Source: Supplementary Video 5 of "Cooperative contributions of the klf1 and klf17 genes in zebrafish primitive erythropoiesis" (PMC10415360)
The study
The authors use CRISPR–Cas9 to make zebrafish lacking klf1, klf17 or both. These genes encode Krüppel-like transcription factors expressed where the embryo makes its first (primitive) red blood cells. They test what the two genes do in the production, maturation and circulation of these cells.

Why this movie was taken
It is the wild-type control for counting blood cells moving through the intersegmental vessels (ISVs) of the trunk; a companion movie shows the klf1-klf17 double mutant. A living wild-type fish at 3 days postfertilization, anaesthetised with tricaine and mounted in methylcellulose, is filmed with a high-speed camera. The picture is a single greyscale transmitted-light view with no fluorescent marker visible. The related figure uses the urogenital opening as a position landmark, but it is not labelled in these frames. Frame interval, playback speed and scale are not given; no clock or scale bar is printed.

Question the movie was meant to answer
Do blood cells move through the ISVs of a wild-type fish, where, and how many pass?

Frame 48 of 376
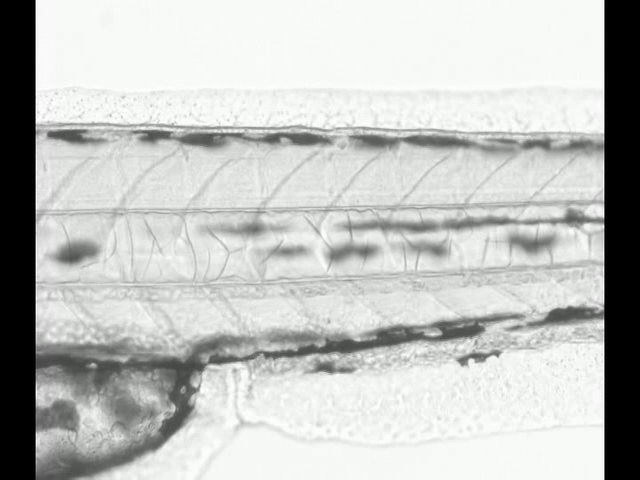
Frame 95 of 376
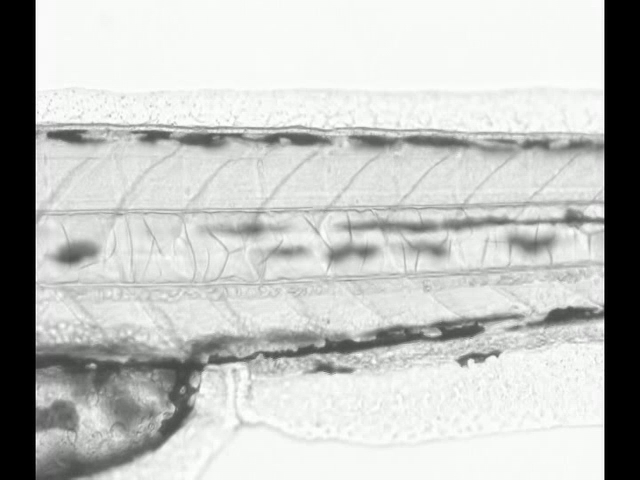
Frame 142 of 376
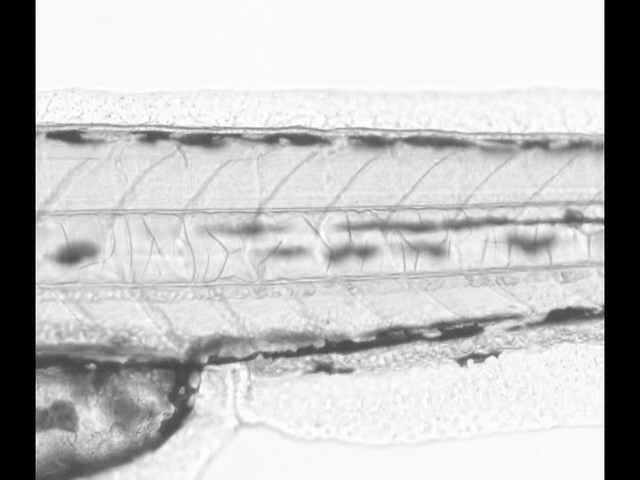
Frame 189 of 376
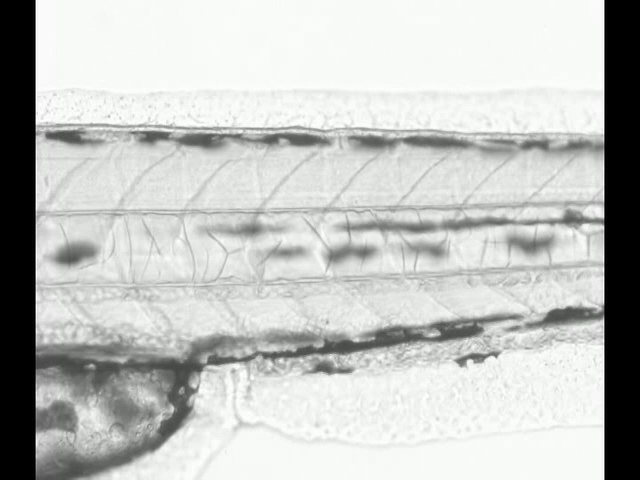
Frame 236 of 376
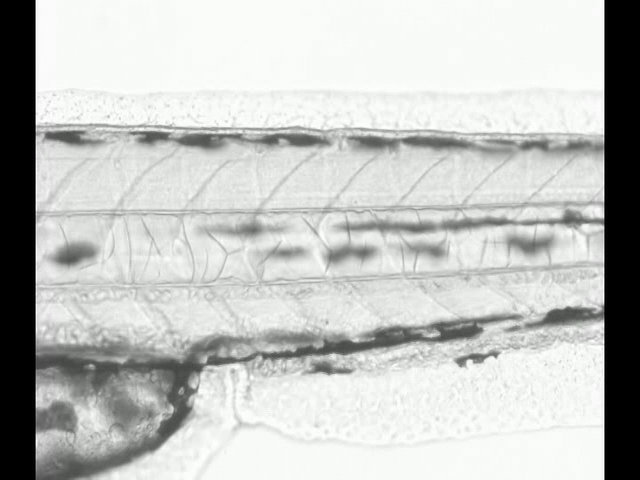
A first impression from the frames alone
Low cell traffic has two forms: a sparse vessel with near-normal cell speed and a sparse vessel with slow cells. From the notes' tracking, single cells cross the sparse tailward venous ISV in about 28-30 frames (about 297-325 and 343-373). A file crosses the busy ISV just headward of the gut's end in about 25 frames (140-165). Speeds therefore look similar, although about 11 cells pass in one and 45-50 in the other. If path lengths are comparable, the sparse vessel has a low concentration of cells and not a low flow. That would be plasma skimming or unequal phase separation at the dorsal branch point. The ISV above the gut is different: it also passes only about 10 cells, but they move slowly (one takes most of frames 189-236), which suggests low flow there. A low count can thus arise in two ways, so cell counts alone do not measure perfusion or red-cell supply. The passages are tracked in the movie; the haematocrit interpretation is inference.

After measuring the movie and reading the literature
Sparse trunk veins also carried slower blood cells
In one wild-type zebrafish larva, the two small veins said to be sparse in different ways are alike: in both, blood cells move at about half the speed of those in the busy comparison vein and lie about twice as far apart.

Two limits come first. The cause is untested, because plasma flow, lumen width and cell splitting at the dorsal branches could not be measured here. And the mutant movie does not repeat the wild-type pattern.

The first reader proposed that a vein can carry few blood cells in two ways: a tailward vein with near-normal speed but thin blood, and a vein above the gut with slow flow. I tested this with kymographs along every clearly visible intersegmental vessel after correcting drift.

The traffic is as described. The tailward vein passes 10-11 cells, the vein above the gut 8-10, and the busy vein just headward of the gut's end at least 37-41.

The key contrast is absent. Cells in the busy vein travel 7.5 and 7.3 px/frame in its dorsal and ventral halves, in the tailward vein 4.0 and 3.5, and in the vein above the gut 4.3 and 3.6. The two sparse veins do not differ in speed (ratios 0.96 and 0.97). All 21 track measurements in the tailward vein, and all 18 in the vein above the gut, lie below the busy vein's medians, although the ranges touch. The original comparison set a shorter measured path against a slow, crowded file; integrated transit is 28.1 frames over 110 px against 19.9 over 132 px.

Speed does not account for the whole deficit. Linear cell density is also 0.39-0.51 of the busy vein's, with intervals below 1 in both halves of both veins. Across seven descending veins of this one fish, four are busy and fast and three sparse and slow, but the third sparse vein is not clearly low in density (0.71, 0.33-1.40) and the speed-density correlation is p=0.052.

The likeliest reading, which is inference, is slow branches that also receive disproportionately few cells. Similar moving-band widths argue weakly against narrow lumens.

Against generality, in the double-mutant movie a vein passing 8 cells has speed similar to veins passing 28 and 21 (ratios 1.00 and 0.84, intervals including 1) but density ratios of 0.30 and 0.51. The reader's broader point, that cell count and speed can come apart, is therefore favoured there, with the caution that one of those veins may mix two vessels.

The source paper counts cells and shows no speeds. Plasma skimming in developing vessels, including zebrafish, is published, as is flux tracking in trunk arteries. What is left is one fish's numbers: a modest case of a known kind.

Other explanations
1. Reader's version: H has near-normal speed and thin blood, B has slow flow. For: H's raw transit of about 28 frames is close to the 25 of C's slow file; the mutant's m316 shows that thin blood without clear slowing can occur. Against, in these vessels: 21 of 21 H track measurements are below C's medians and H/B speed is about 1. About 5%.

2. Low flow alone, normal cell density. For: speed is about half. Against: density ratios to C are 0.39-0.51 with upper limits 0.62-0.77, and C is undercounted, which makes the true ratios lower. About 10%.

3. Narrower lumen lowers cells per length without lower concentration. Weakly against: moving-band widths are alike. Lumen not measured. About 20%.

4. Missed out-of-focus cells. Against: counts agree in two halves of each vessel (H 10 and 11, B 8 and 9, C 38 and 40) and H's gap is at background. About 5%.

5. Stiff or tight-fitting cells brake the vessel. B's cells slow to 2.0 px/frame at its ventral end. Untested; may act together with the main explanation.

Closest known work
PMC8220266 (passages opened), nearest: developing mouse retina simulation plus zebrafish caudal vein plexus imaging. Same: developing vessels, heterogeneous red-cell perfusion, red-cell flux rising almost monotonically with blood flow, depletion attributed to plasma skimming. Differs: plexus and retina, not trunk venous ISVs; speed and spacing per venous ISV not seen in the passages read.

PMC5747476 (passages opened): red cells tracked in zebrafish trunk intersegmental arteries at 4 dpf. Same: flux and velocity per ISV. Differs: arteries, roughly uniform fluxes, only minute haematocrit differences predicted, and 1/v rising with cell number within a vessel; mine is a comparison between veins.

PMC6750893 (passages opened): mouse cortex, haematocrit heterogeneity from unequal partitioning. Same principle, other vessels.

PMC10721208 (passages opened): zebrafish ISV cell-and-plasma model, including low haematocrit with maintained arterial flow. Same vessels; no such comparison of sparse and busy veins in the passages read.

Left as new: only the per-vessel numbers for venous ISVs in one wild-type fish.

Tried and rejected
Straight-line track detection gave false slow tracks and undercounts in dense vessels; speeds therefore come from ensemble shear fits with block bootstrap, and only well-detected tracks were used for per-cell counts. Per-cell dynamic programming jumped between neighbouring cells in C and was discarded. DLAV kymographs could not resolve splitting at branches. The aortic pulsation spectrum gave no clear heartbeat, so there is no real-time scale. The lower half of F is contaminated by faint tracks and was not used. My first draft said the mutant's sparse vein behaves like the wild-type ones; the within-movie comparison does not support that and it is withdrawn.

